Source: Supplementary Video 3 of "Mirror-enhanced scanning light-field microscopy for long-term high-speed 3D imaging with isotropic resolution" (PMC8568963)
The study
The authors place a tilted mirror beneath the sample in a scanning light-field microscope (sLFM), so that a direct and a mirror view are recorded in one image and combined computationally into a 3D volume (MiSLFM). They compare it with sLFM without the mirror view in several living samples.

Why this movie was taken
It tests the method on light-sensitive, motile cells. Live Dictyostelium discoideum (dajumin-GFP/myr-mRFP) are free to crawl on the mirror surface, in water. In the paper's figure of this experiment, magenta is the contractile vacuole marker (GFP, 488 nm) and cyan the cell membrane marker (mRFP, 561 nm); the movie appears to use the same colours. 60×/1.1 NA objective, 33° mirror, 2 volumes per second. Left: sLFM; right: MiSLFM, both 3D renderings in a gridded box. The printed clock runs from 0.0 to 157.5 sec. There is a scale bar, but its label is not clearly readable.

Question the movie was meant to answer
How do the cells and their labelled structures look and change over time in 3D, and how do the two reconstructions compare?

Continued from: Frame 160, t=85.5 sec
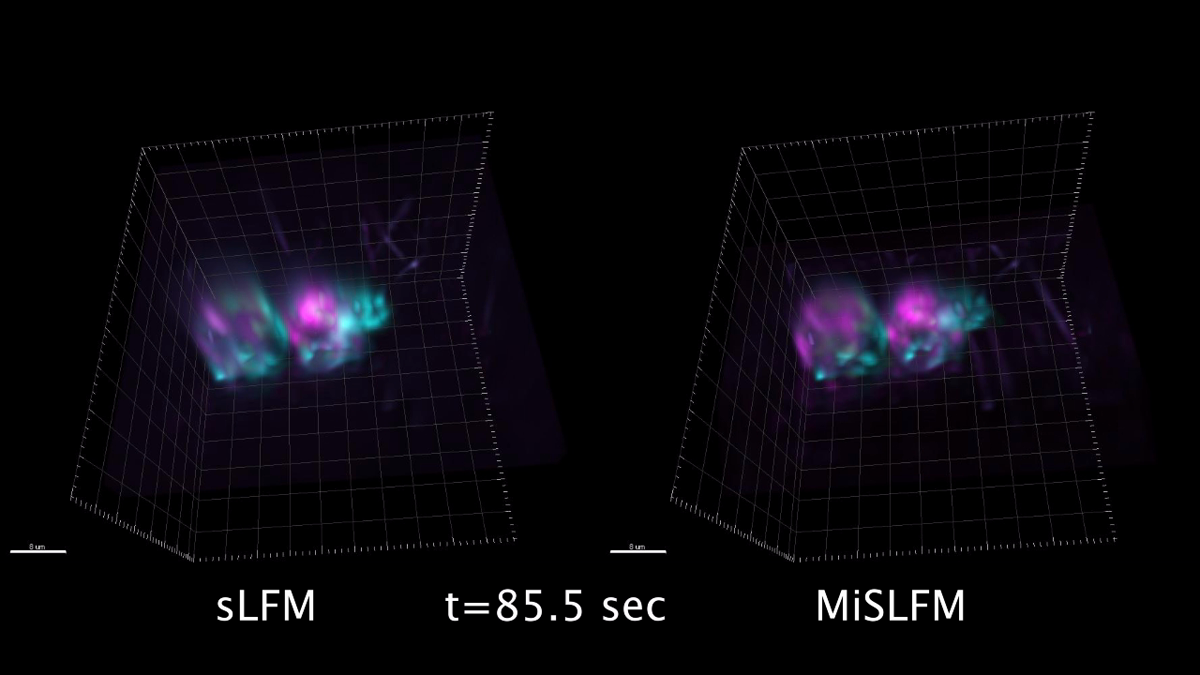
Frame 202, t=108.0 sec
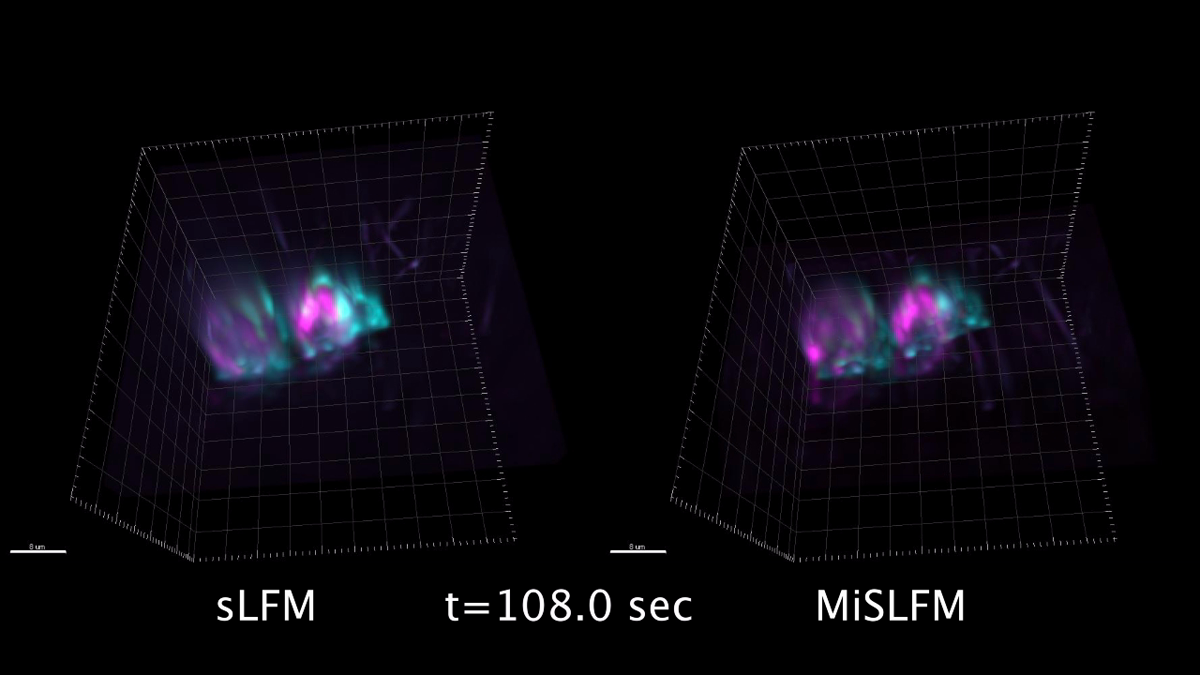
The second amoeba stops lengthening its leading lobe and broadens its front instead. A thin tip appears at 90 s, but by 99 s the lobe has pulled back into a blunt mass. It opens into a myr-mRFP ring around a dim centre at 103.5 s in sLFM, then draws out to a point by 108 s. This revives the cup idea, but the ring is lost without visible closure, so a ruffle fits equally well. At the base of the lobe the rounded myr-mRFP body sharpens and brightens again from 99 s. The neck fills in as the body joins the lobe, and a second membrane peak rises on top from 103.5 s, probably a competing actin-driven protrusion.

Its rounded dajumin body spreads and by 108 s forms an arch over a dimmer gap. The gap stays open on its lower side, and a dim region already lay below the dajumin mass before it arched, so a closed bladder lumen is not shown; membrane draped over the nucleus or over vacuole-poor cytoplasm would look similar.

The first amoeba's bright lower corner fades after 94.5 s, while MiSLFM shows dajumin concentrating at its far margin from 94.5 s into a compact spot by 103.5-108 s. sLFM shows this only weakly, so bladder formation there is tentative.

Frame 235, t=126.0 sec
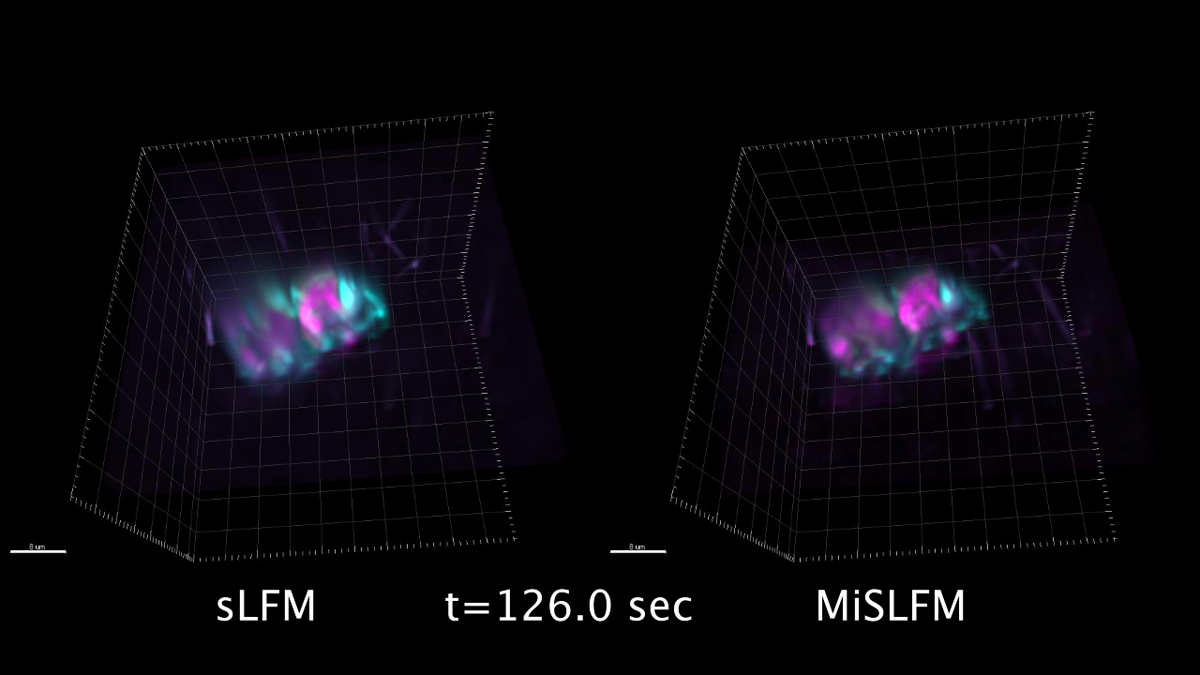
The first amoeba speeds up from a slow creep into whole-cell movement toward its neighbour. Its body shifts about 3.5 µm in 18 s. The far margin and lower outer corner draw inward throughout, faster after 117 s, while the gap between the cells narrows until their membrane signals nearly meet. This fits myosin-driven rear retraction with advance on the facing side. A thin strand stands where the rear had been; it was already visible through the cell at the same spot in earlier volumes, so it is surface debris or a mark uncovered by the cell rather than a new retraction fibre. The dajumin patch, also visible in sLFM at 112.5 s, travels inward with the rear and stays rounded in MiSLFM at 126 s, making a real vacuole cluster more likely; other work finds the vacuole at the rear of migrating cells (PMC9344532).

The second amoeba's front stalls, and its upper membrane peak flattens. Behind the front, the rounded myr-mRFP body present since the start brightens and tightens to about 2-2.5 µm in MiSLFM by 117 s, so it is a lasting compartment or fold, not a product of the recent ring. Dajumin curves around a dim centre through 121.5 s, then becomes more compact, while a small separate dajumin spot brightens below the front from 117 s in both reconstructions. It may be a new bladder or cluster; no discharge is resolved.

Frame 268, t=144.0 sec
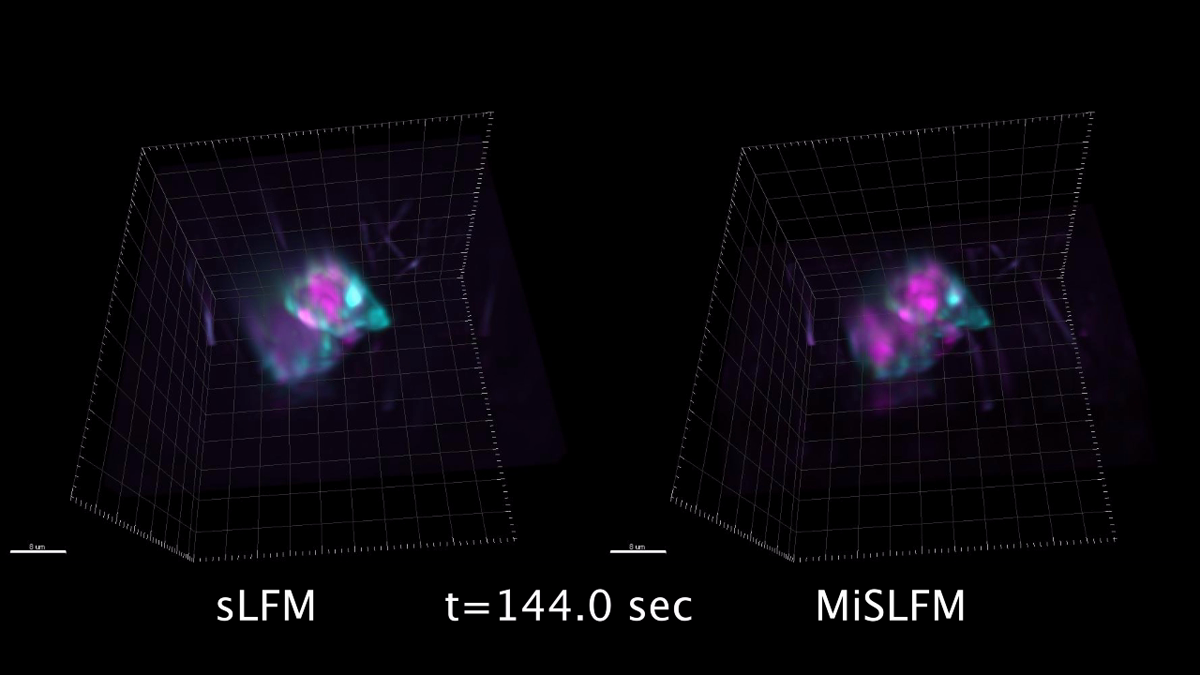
The first amoeba keeps advancing toward its neighbour, which stays nearly in place. Its rear and lower outer corner draw in throughout, most clearly by 135 s, so the body shortens against or partly beneath the second cell; overlap in the rendered view cannot prove contact. This fits continued actomyosin rear retraction, at roughly 0.2 µm per second. Its dajumin patch moves with the body and, in MiSLFM, grows into a broad mass by 144 s, probably clustering vacuole membrane.

The second amoeba stops extending and compacts its front: an open myr-mRFP loop fills into a blunt, triangular lobe from 139.5 s, probably as a ruffle folds or retracts. The long-lived myr-mRFP body becomes slightly smaller but persists beside the front, again favouring an internal compartment over a fleeting ruffle. Nearby, the dajumin arch breaks into several compact bodies from 130.5 s and then a mottled cluster, fitting gathered tubules or small bladders. The small dajumin spot below the front is brightest at about 130.5-135 s and dims by 144 s, while that front compacts. This could be a bladder emptying, but it fades over several seconds with no visible collapse, so no discharge is resolved.

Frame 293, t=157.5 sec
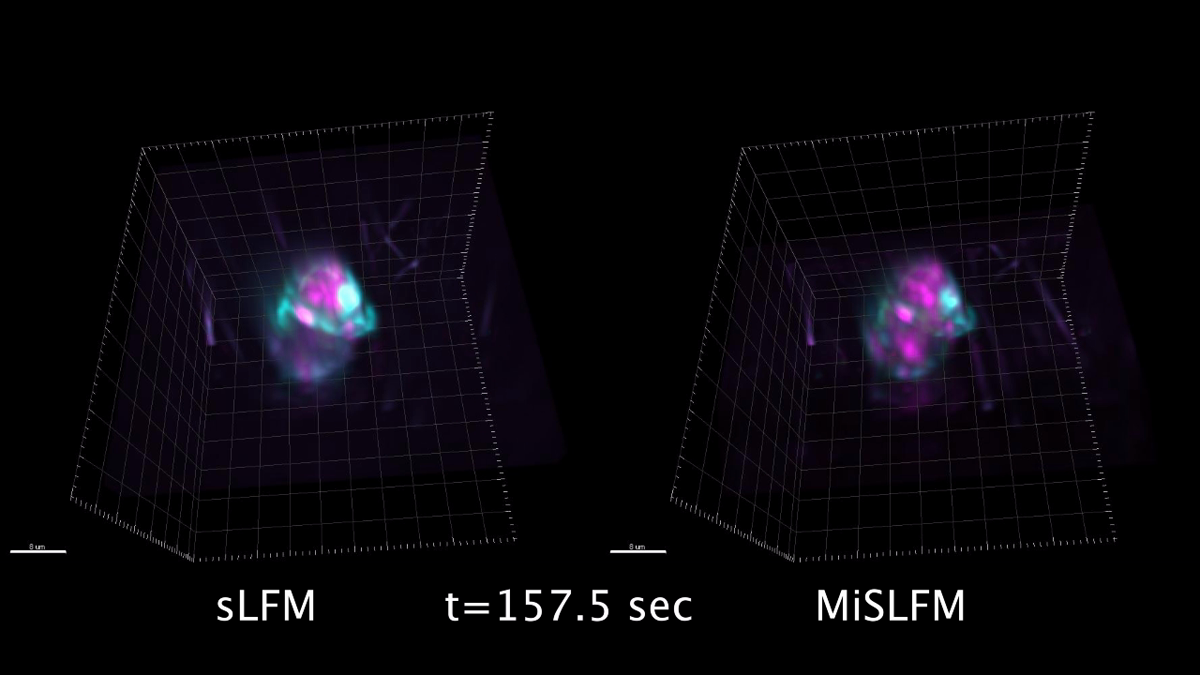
The first amoeba keeps crawling toward its neighbour: its rear draws in, most clearly between 148.5 and 153 s, and the body becomes rounder and lies largely under or against the second cell in this view. Its broad dajumin mass shrinks to a smaller, brighter patch nearer the boundary by 157.5 s, so vacuole membrane is still rearranging as the cell moves, without a resolved discharge.

The second amoeba withdraws its blunt front by about 2 µm, which shortens steadily, while a myr-mRFP-rich edge strengthens on its opposite, inner side after 148.5 s. This may be a new protrusion as the old front loses dominance, but it is clearer in sLFM than MiSLFM, and the first cell's overlapping membrane could contribute. The long-lived myr-mRFP body broadens and persists to the end. Near the boundary, a patch carrying both markers brightens, perhaps vacuole beside folded membrane; overlap in projection cannot show fusion.

Both cells remain active to the end, so imaging did not halt motility. The myr-mRFP signal on display has fallen by about a third in sLFM and half in MiSLFM since the start, more than dajumin, which fits some bleaching, though the overlap of the cells also hides membrane; subtler light stress is untested.

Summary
Dictyostelium must expel the water that enters by osmosis while it crawls. From other work, dajumin-marked tubules and bladders collect and discharge this water, while actin protrusion and myosin contraction move the cell. Here, the two amoebae start side by side (0 s). Their dajumin patches spread, cluster and regroup throughout. In the second cell, rounded patches stand out at 40.5 s, and an arch at 108 s lies over a dim gap that is open below, so it is not a proven lumen. In the first cell, a spot at the far margin strengthens at 67.5-76.5 s, dims, and returns by 103.5 s. This suggests cycling between tubules and bladders, but no complete filling and discharge was resolved.

The second cell formed short-lived myr-mRFP folds (9-36 s), then stretched outward and pushed out a lobe (40.5-85.5 s). Its body followed, shifting about 7 µm by 126 s, roughly half its length, before the front stalled and withdrew by 157.5 s. A compact myr-mRFP body stayed inside or beside this moving cell from start to end. The first cell's rear crept inward by about 4 µm up to 108 s (0.04 µm per second), then about five times faster (0.2 µm per second) toward its neighbour, ending largely under or against it in this view. Vacuole remodelling thus continued both in place and during crawling.

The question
Partly answered. Both reconstructions follow protrusion, retraction and crawling (40.5, 108 and 157.5 s), and vacuole redistribution in the second cell. MiSLFM gives less haze and more separate compartments. The second cell's myr-mRFP body is about 3 µm and round in MiSLFM at 0 s but about 6 by 3 µm in sLFM, and at 27 s sLFM merges it with a thin fold that MiSLFM keeps apart. First-cell dajumin at 67.5-76.5 and 108 s is weak in sLFM. The thin membrane front is dimmer in MiSLFM, so gains are not uniform. The scale bar reads 8 µm when enlarged, but with one fixed perspective view lengths are approximate, and no independent reference tests true 3D shape or resolution. The movie itself shows only one volume every 4.5 s, so a brief discharge can fall between volumes. Continued motility shows that imaging did not stop the cells, but displayed myr-mRFP falls by a third (sLFM) to a half (MiSLFM), probably partly bleaching, and there is no unexposed control.

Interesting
1. The first amoeba speeds up toward its neighbour after about 108 s, when the neighbour has already moved several micrometres in roughly the same direction. It could be following a signal, guided by contact or released space, or moving by chance; with one pair, confidence in a directed response is low. Track many pairs and isolated cells, use side views to test contact, and disrupt cAMP signalling or adhesion.

2. The compact myr-mRFP body in the second cell can be followed from 0 to 157.5 s, dimmest in MiSLFM from about 58.5 to 94.5 s, and it stays near the base of the front. It predates the ring-like ruffle at 103.5 s, so that ruffle did not form it. A recycling compartment beside the nucleus (known from other work, PMC3586950), an old macropinosome or a deep fold are all possible. Its persistence is fairly clear; its identity is not. Add a nuclear dye, a p25 or Golgi marker and fluorescent dextran.

3. Dajumin stays largely out of the second cell's leading lobe, and a patch moves inward with the first cell's retracting rear (112.5-126 s). Other work finds the contractile vacuole at the rear of migrating cells, where it may be placed by the lipid PI(4,5)P2 and release cAMP (PMC9344532); dense front actin or rearward flow could also contribute. Confidence is moderate for the placement, low for the cause. Image dajumin with LifeAct and a PI(4,5)P2 reporter in crawling cells, and inhibit myosin II.

